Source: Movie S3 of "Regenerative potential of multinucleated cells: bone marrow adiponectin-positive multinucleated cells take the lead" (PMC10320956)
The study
The authors isolate large multinucleated cells (LMCs) from mouse bone marrow, follow them in culture, and test their part in marrow regeneration using irradiated mice and transplantation.

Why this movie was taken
It is part of the basic description of how LMCs look and behave in the first hours after isolation. Marrow cells were passed through a 100 µm strainer, those held on a 20 µm strainer were collected, and they were plated at low density. Imaging is transmitted light on an inverted microscope (Motic, with Moticam camera), greyscale; no fluorescent marker is described for the live imaging, so brightness is optical contrast only. Single panel. The file opens with an animated title card with logos; a dark arrowhead in the field was added by the authors. The culture appears to be from normal, untreated mice, but the paper does not say so for this movie. Frame interval, total time and scale are not given.

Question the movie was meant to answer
How do large marrow cells and smaller cells near them behave over time in early culture, and do they interact?

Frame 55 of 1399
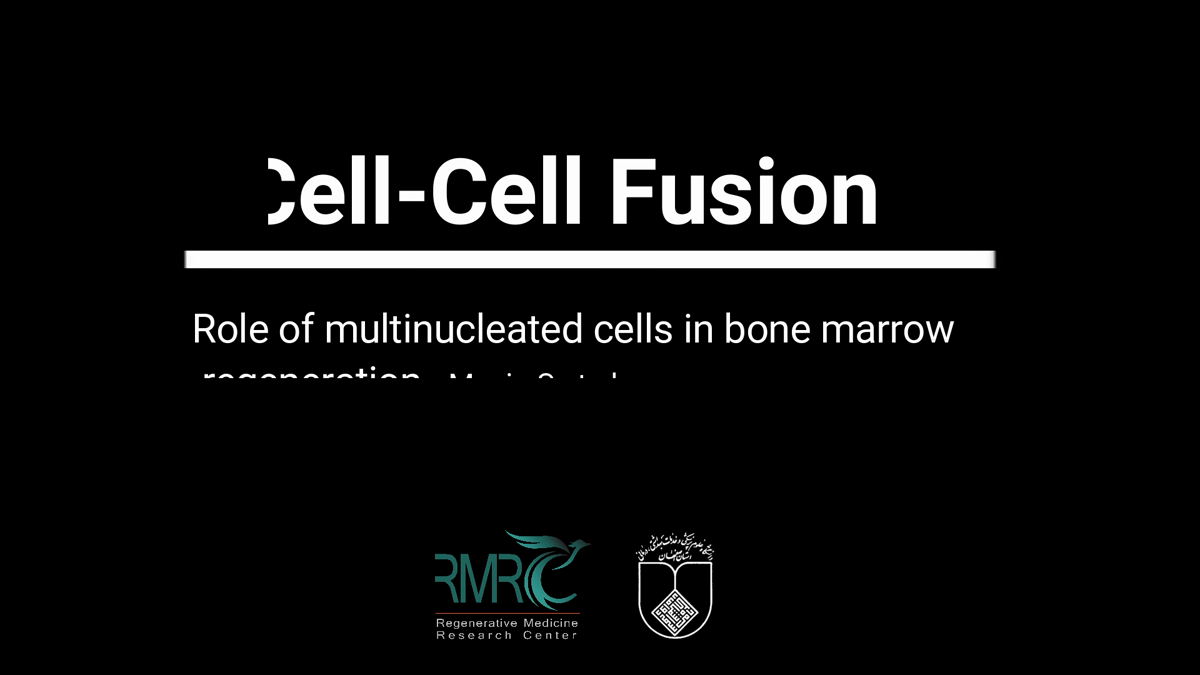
The system is mouse bone marrow freshly taken out of its niche: large cells kept by a 20 µm strainer, with whatever smaller marrow cells came along, settling at low density on a dish. In marrow generally, cells this large include megakaryocytes, which hold one lobed polyploid nucleus built by endomitosis, and osteoclasts, which gain many nuclei when monocyte-lineage precursors fuse; macrophages can also form giant cells. The smaller cells are probably a mix of blood progenitors, leukocytes and stromal cells. In culture, such cells would be expected to attach, spread through actin-driven protrusion and, if motile, crawl into one another.

The experiment asks what follows contact. True fusion requires two plasma membranes to merge and the cytoplasms to become continuous, leaving one larger cell. Adhesion, one cell crawling over another, engulfment, and entry of a live cell into another (emperipolesis, well known in megakaryocytes) can look similar in unlabelled transmitted light, which shows outlines but not membrane continuity.

No cells are visible yet, so their starting state is unknown. The title card names "Cell-Cell Fusion", which is the authors' interpretation, to be tested against whether two cells lose their boundary and stay as one.

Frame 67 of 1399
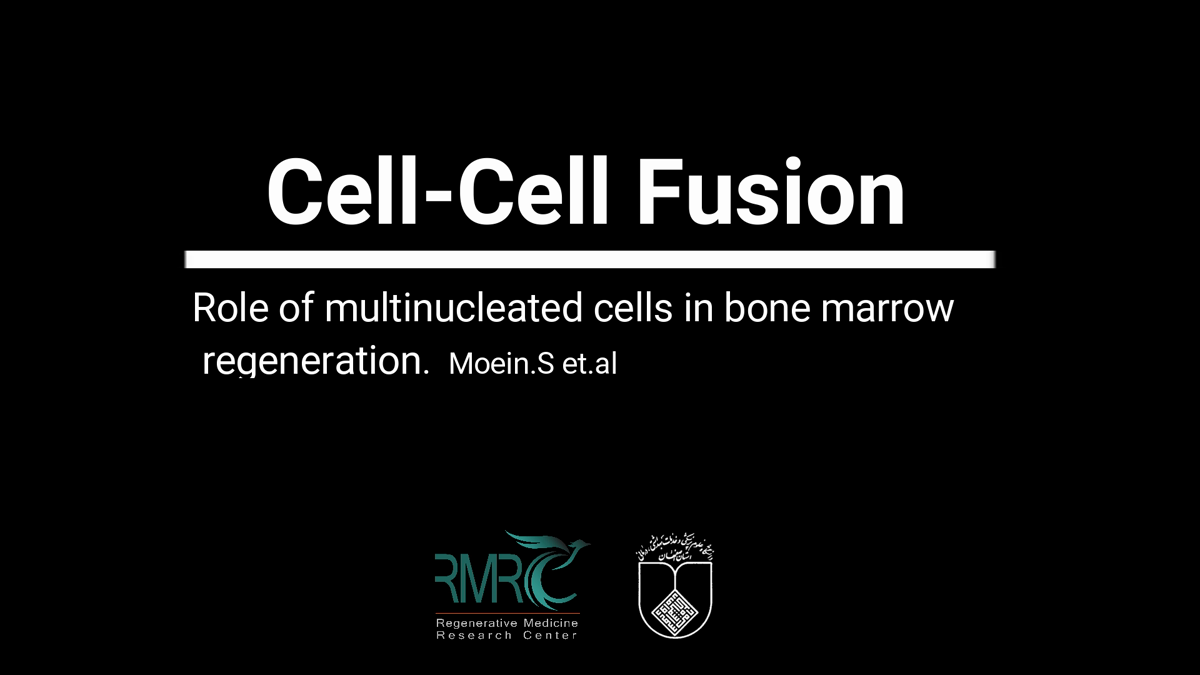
The marrow cells are still out of view, so this interval says nothing about their attachment, movement or contact; only the title card is still assembling. No culture time can be read from it either, because the live recording has not begun.

The title links multinucleated cells to marrow regeneration, which is the study's claim and not something shown here. It does raise one point to carry forward: a cell can become multinucleated by fusing with another, or by copying its DNA and dividing its nucleus without splitting its cytoplasm. Seeing a large cell with several nuclei would therefore not reveal how it formed. Even a fusion event caught on film would show that these cells can fuse in a dish, and would leave open whether fusion made the original large cells or helps marrow recover in the animal.

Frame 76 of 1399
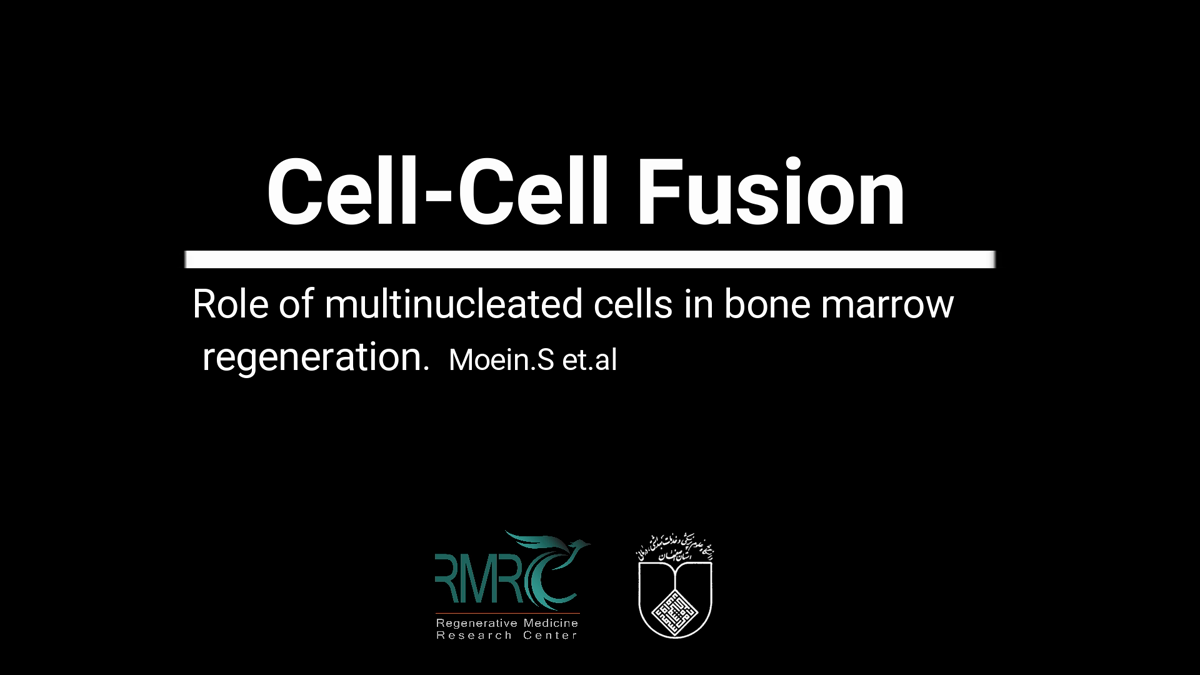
The marrow cells have still not appeared, so nothing can be said about whether they have attached, spread or met one another. Only the title text moves, settling into its final position. This interval therefore neither supports nor weakens the fusion claim, and it cannot be counted as culture time. When the cells do come into view, the first thing to establish is whether the large and small cells begin as separate, intact bodies, because a later loss of boundary means little without that baseline.

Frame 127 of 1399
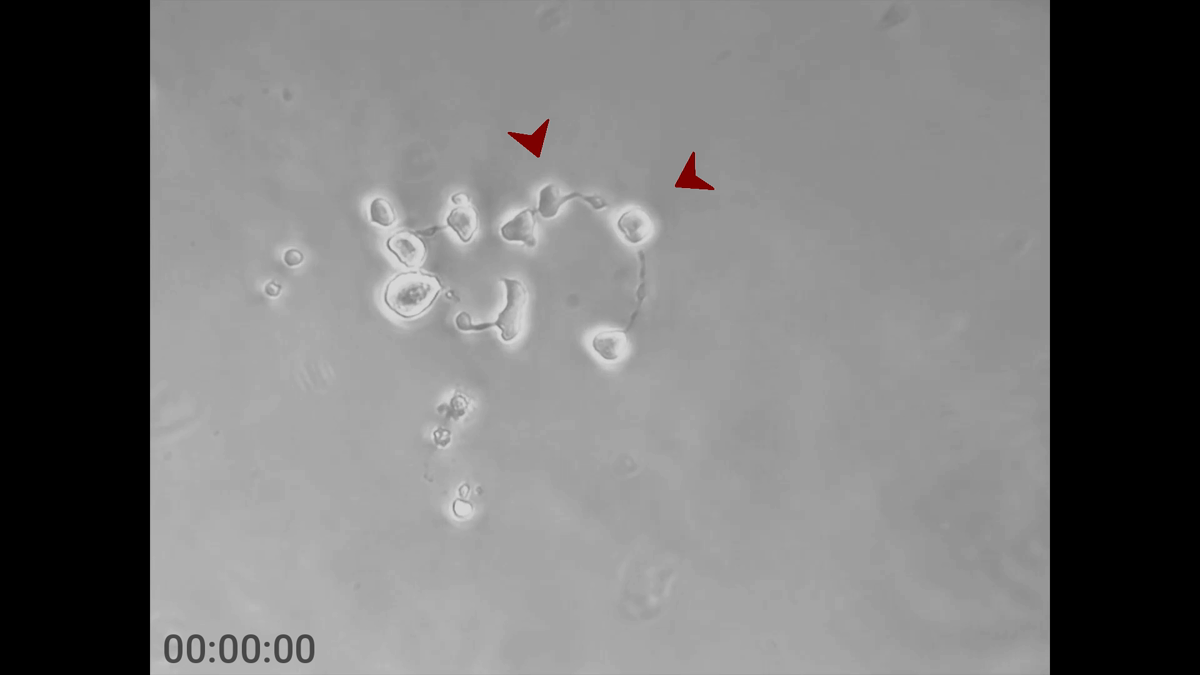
The marrow cells are now in view as separate bodies, which gives the baseline needed to judge fusion. Several are already polarised, each with a compact body and a long thin process swollen at intervals or at its tip. These could be the stretched tails of crawling cells still stuck to the dish, exploratory protrusions, or proplatelet-like extensions, which megakaryocytes are known to make; one still image cannot separate these.

The authors mark a tailed cell, touching a neighbour on one side, and a rounded cell nearby. The tailed cell's process points at the rounded cell and seems to stop short of it, while a third cell's beaded process reaches toward it from the opposite side. The bright halo of thick, rounded cells could hide a fine link, so contact there is unresolved.

The largest cell has a granular centre, but its nuclei cannot be counted. A few small, knobbly cells are possibly blebbing or dying. The clock reads zero, so no behaviour has been seen yet.

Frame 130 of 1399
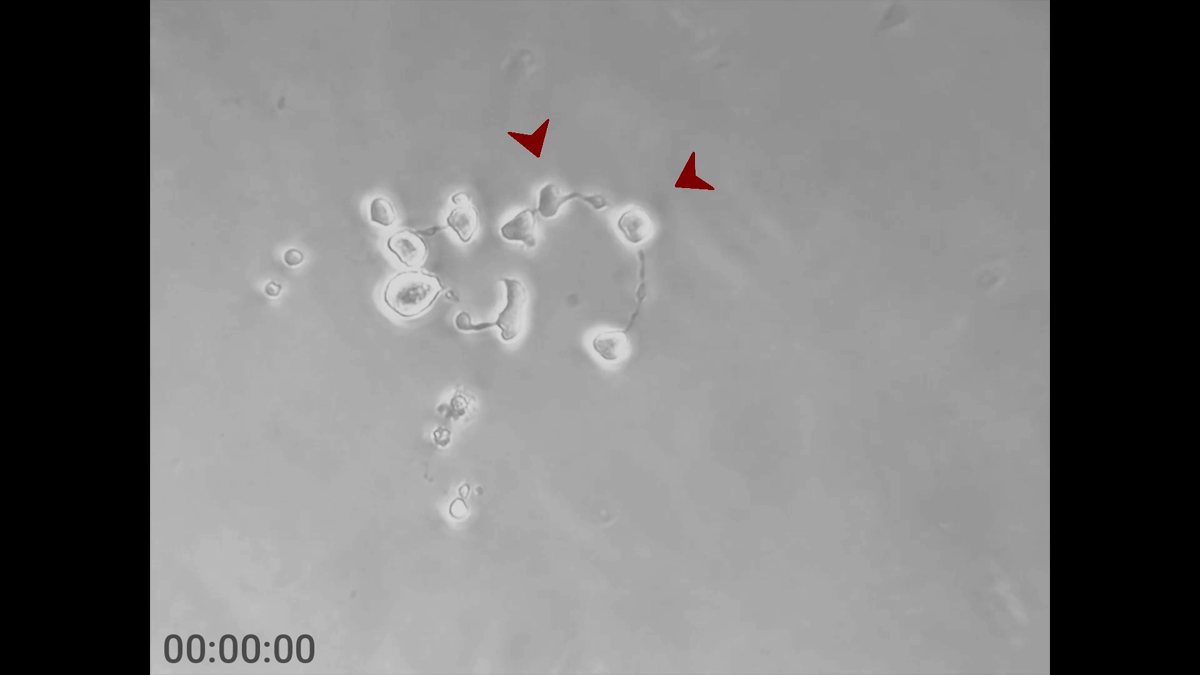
The clustered marrow cells hold their positions and shapes, including both marked cells and the thin processes, while out-of-focus material in the medium shifts. That contrast suggests the cells are already held to the dish, to one another, or both, rather than drifting in suspension. In freshly plated marrow, integrin-based adhesion would be the usual anchor, though nothing here identifies the molecules.

The clock still reads zero, so the interval is probably too short for crawling or for a process to lengthen measurably. The tailed cell's process still appears to stop just short of the rounded cell, and the process from the third cell has not visibly advanced or retracted. This stillness cannot tell a trailing tail from an exploratory protrusion or a proplatelet-like extension, and it gives no evidence of fusion. The small bright cell lowest in the group shifts only slightly, too little to call migration.

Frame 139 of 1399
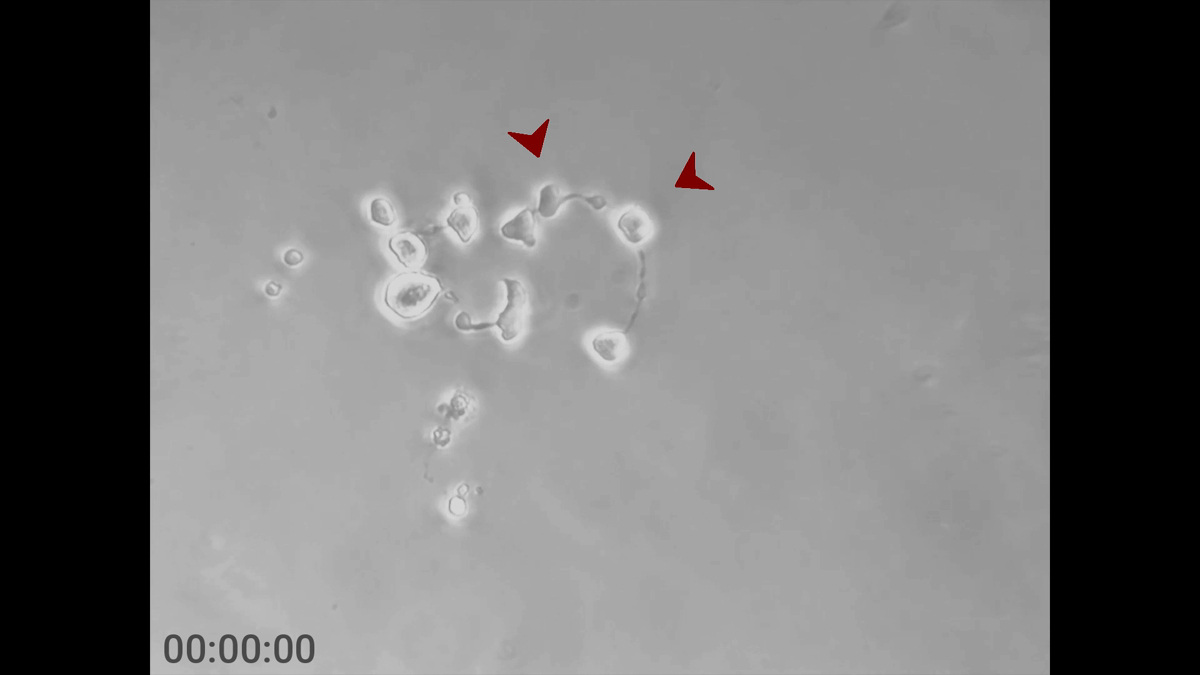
The marrow cells remain separate and largely still, and neither marked cell has approached the other. The tailed cell's swollen tip keeps its short gap from the rounded cell, and the third cell's beaded process holds the same curve and reach. Both processes stay put while blurred material drifts through the medium above, so they are probably anchored to the dish or held by their own cytoskeleton rather than trailing loosely, although flow close to the dish would be slow anyway. That slightly favours stuck tails or adherent protrusions over free-floating proplatelet-like extensions, without excluding them.

The small body capping the cell beside the marked group keeps its hooked form, so it is either a bleb or an attached small cell that is quiet over this short span. The clock still reads zero, so this stillness says little about motility over hours, and no boundary has been lost that could suggest fusion.

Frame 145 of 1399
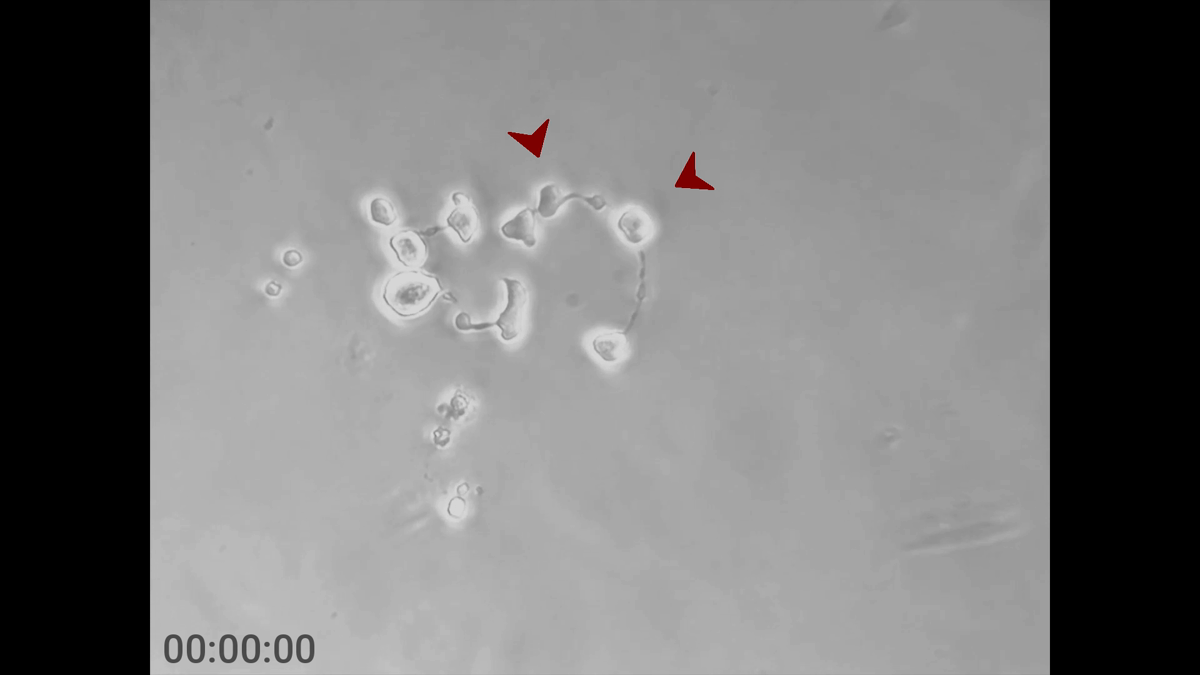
The marrow cells stay attached and separate. The tailed cell's swollen tip still stops just short of the rounded marked cell, and the third cell's beaded process has neither lengthened nor pulled back. Out-of-focus material again sweeps through the medium without displacing them, which adds to the case for anchorage.

The small body capping the cell beside the marked group keeps its hooked outline and looks continuous with that cell, compatible with a persistent bleb or protrusion, or with a small cell stuck to it. The largest cell keeps its granular centre and its pointed side facing a small neighbouring body; whether a thin bridge joins them cannot be resolved.

The clock still reads zero, so this remains a baseline: the cells are close enough to interact, but nothing yet shows directed movement, new contact or fusion.

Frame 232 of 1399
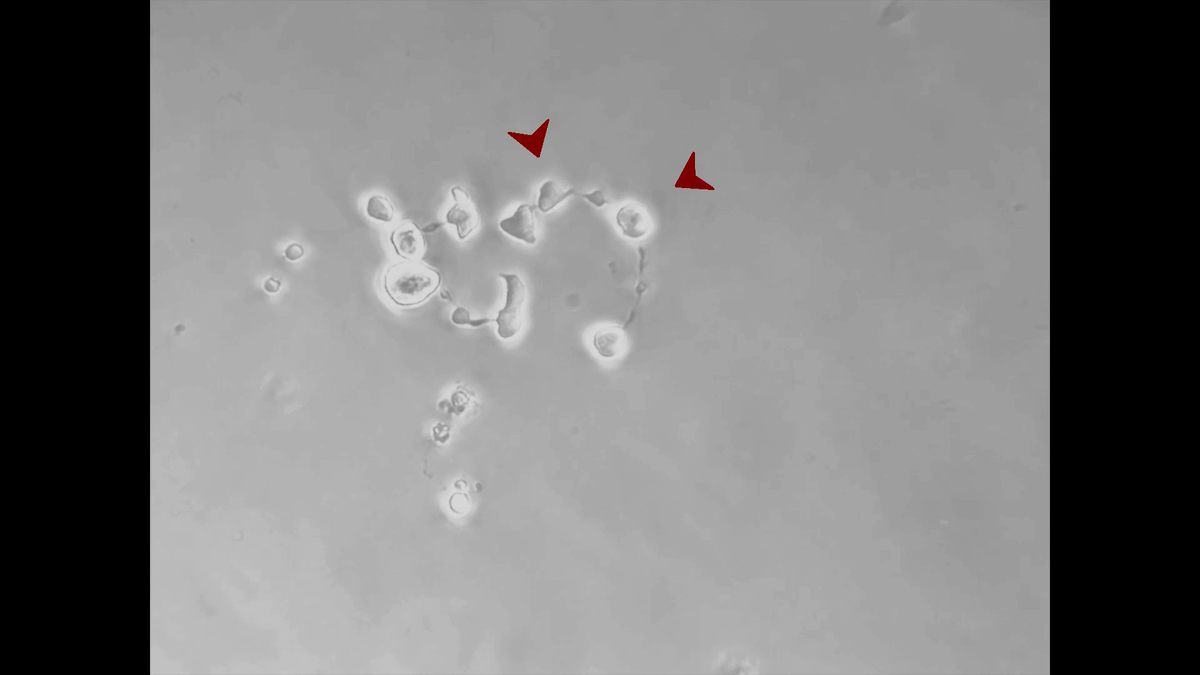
The marrow cells are now slowly reshaping, the first sustained activity in this culture. The tailed cell's body has drawn out into the base of its process, so the thin stretch leading to the swollen tip is shorter and thicker, yet the tip keeps its small gap from the rounded cell. The curved cell near the largest one shows a similar change, its end knob broadening into its stalk. Cytoplasm is probably flowing into these processes, driven by actomyosin or microtubules, which fits active protrusions better than passive tails.

The third cell's process keeps its reach, but its middle swelling stands out more, possibly as material shifts along it. The largest cell's pointed side has become blunter, perhaps through cortical tension. The capping body flattens and then draws out, so it is an active protrusion or a deformable attached cell.

Most cells share a slight shift, which is stage drift, but the largest cell and the smaller rounded cell pressed against it move about twice as far, away from the knobbly cells. This extra step, about a tenth of the largest cell's width, is the first real displacement; crawling or pulling by neighbours could cause it. The clock has gone, so rates are unknown, and no cells have merged.

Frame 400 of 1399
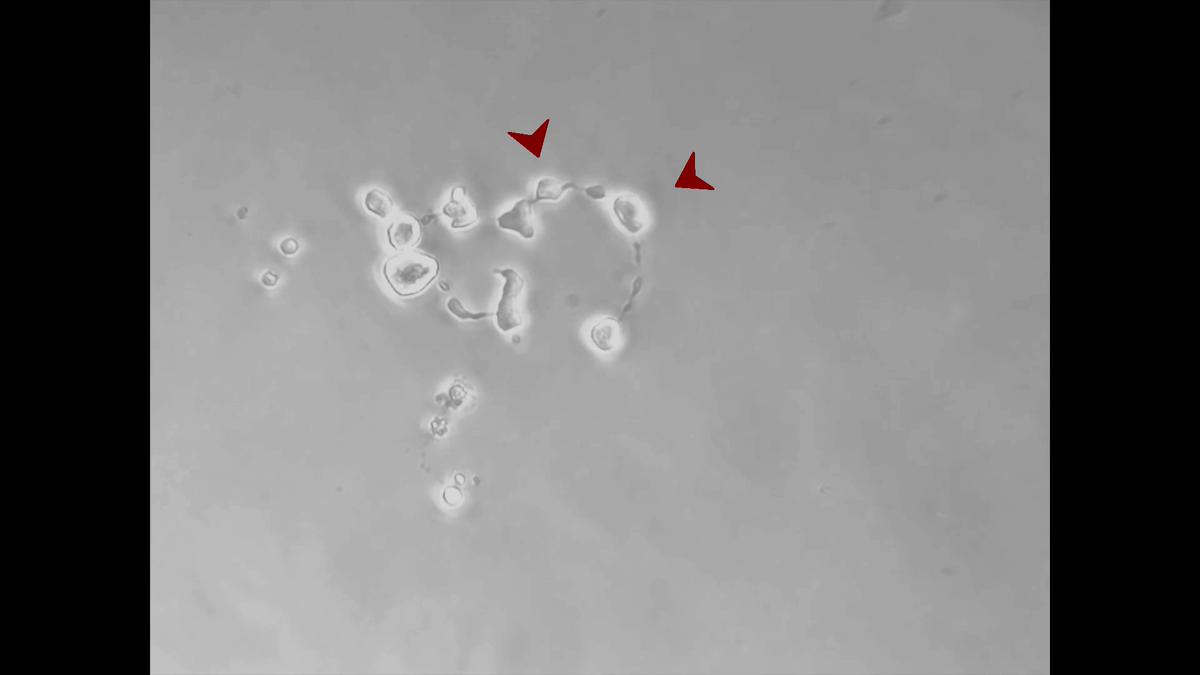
The marrow cells keep remodelling and most hold their ground, and the clock, which reads 00:05:00 partway through, places these changes on a scale of minutes if it is in hours:minutes:seconds. That speed fits actomyosin contraction and cytoplasmic flow. The largest cell and the rounded cell pressed against it keep creeping away from the knobbly cells, so the largest is now displaced by about a fifth of its width beyond the shared drift.

The rounded marked cell has become oval, with one end toward the tailed cell's swollen tip, but its centre has not moved once drift is allowed for. It may be polarising toward the tip, although chance orientation is possible, and a narrow gap or unresolved contact remains. The tailed cell's body has become compact again and its process is thinner, while its tip has become larger and denser than before, so cytoplasm probably passes between body and tip rather than steadily filling the process. Its neighbour bulges into lobes while staying joined or apposed to it.

The third cell's swelling has stretched into a spindle and the link beyond it has thinned, perhaps as cytoplasm redistributes. The capping body repeatedly rounds and elongates, favouring a dynamic bleb or knob. No cells have fused.

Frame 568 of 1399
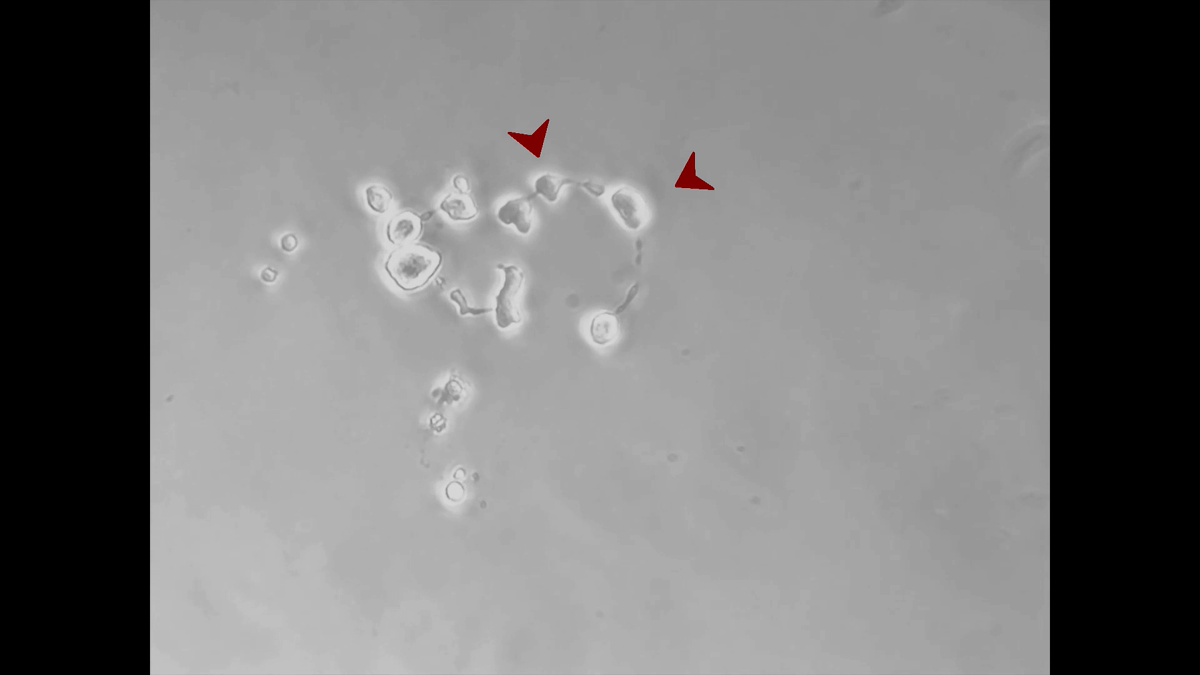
The marrow cells keep changing shape while anchored. The clock reads 00:10:00 early in this interval, which supports reading it as minutes and makes this remodelling slow. The curved cell's end knob, a smooth club at first, narrows and kinks in the later part while its stalk stays attached, probably as cytoplasm drains back or the local cortex contracts. The largest cell becomes more angular, consistent with uneven cortical tension or local adhesion, and its granular centre persists.

The third cell's spindle swelling now lies closer to its cell body, and the link beyond has broken into separate beads with a clearer gap. That suggests retraction or thinning rather than continued reach toward the rounded marked cell, although a strand too thin to resolve could remain.

The marked cell stays oval beside the tailed cell's tip, with no net approach after allowing for drift. Its persistent elongation is compatible with polarity but does not show attraction. The tailed cell's neighbour has rounded into two lobes, and no cells have merged.

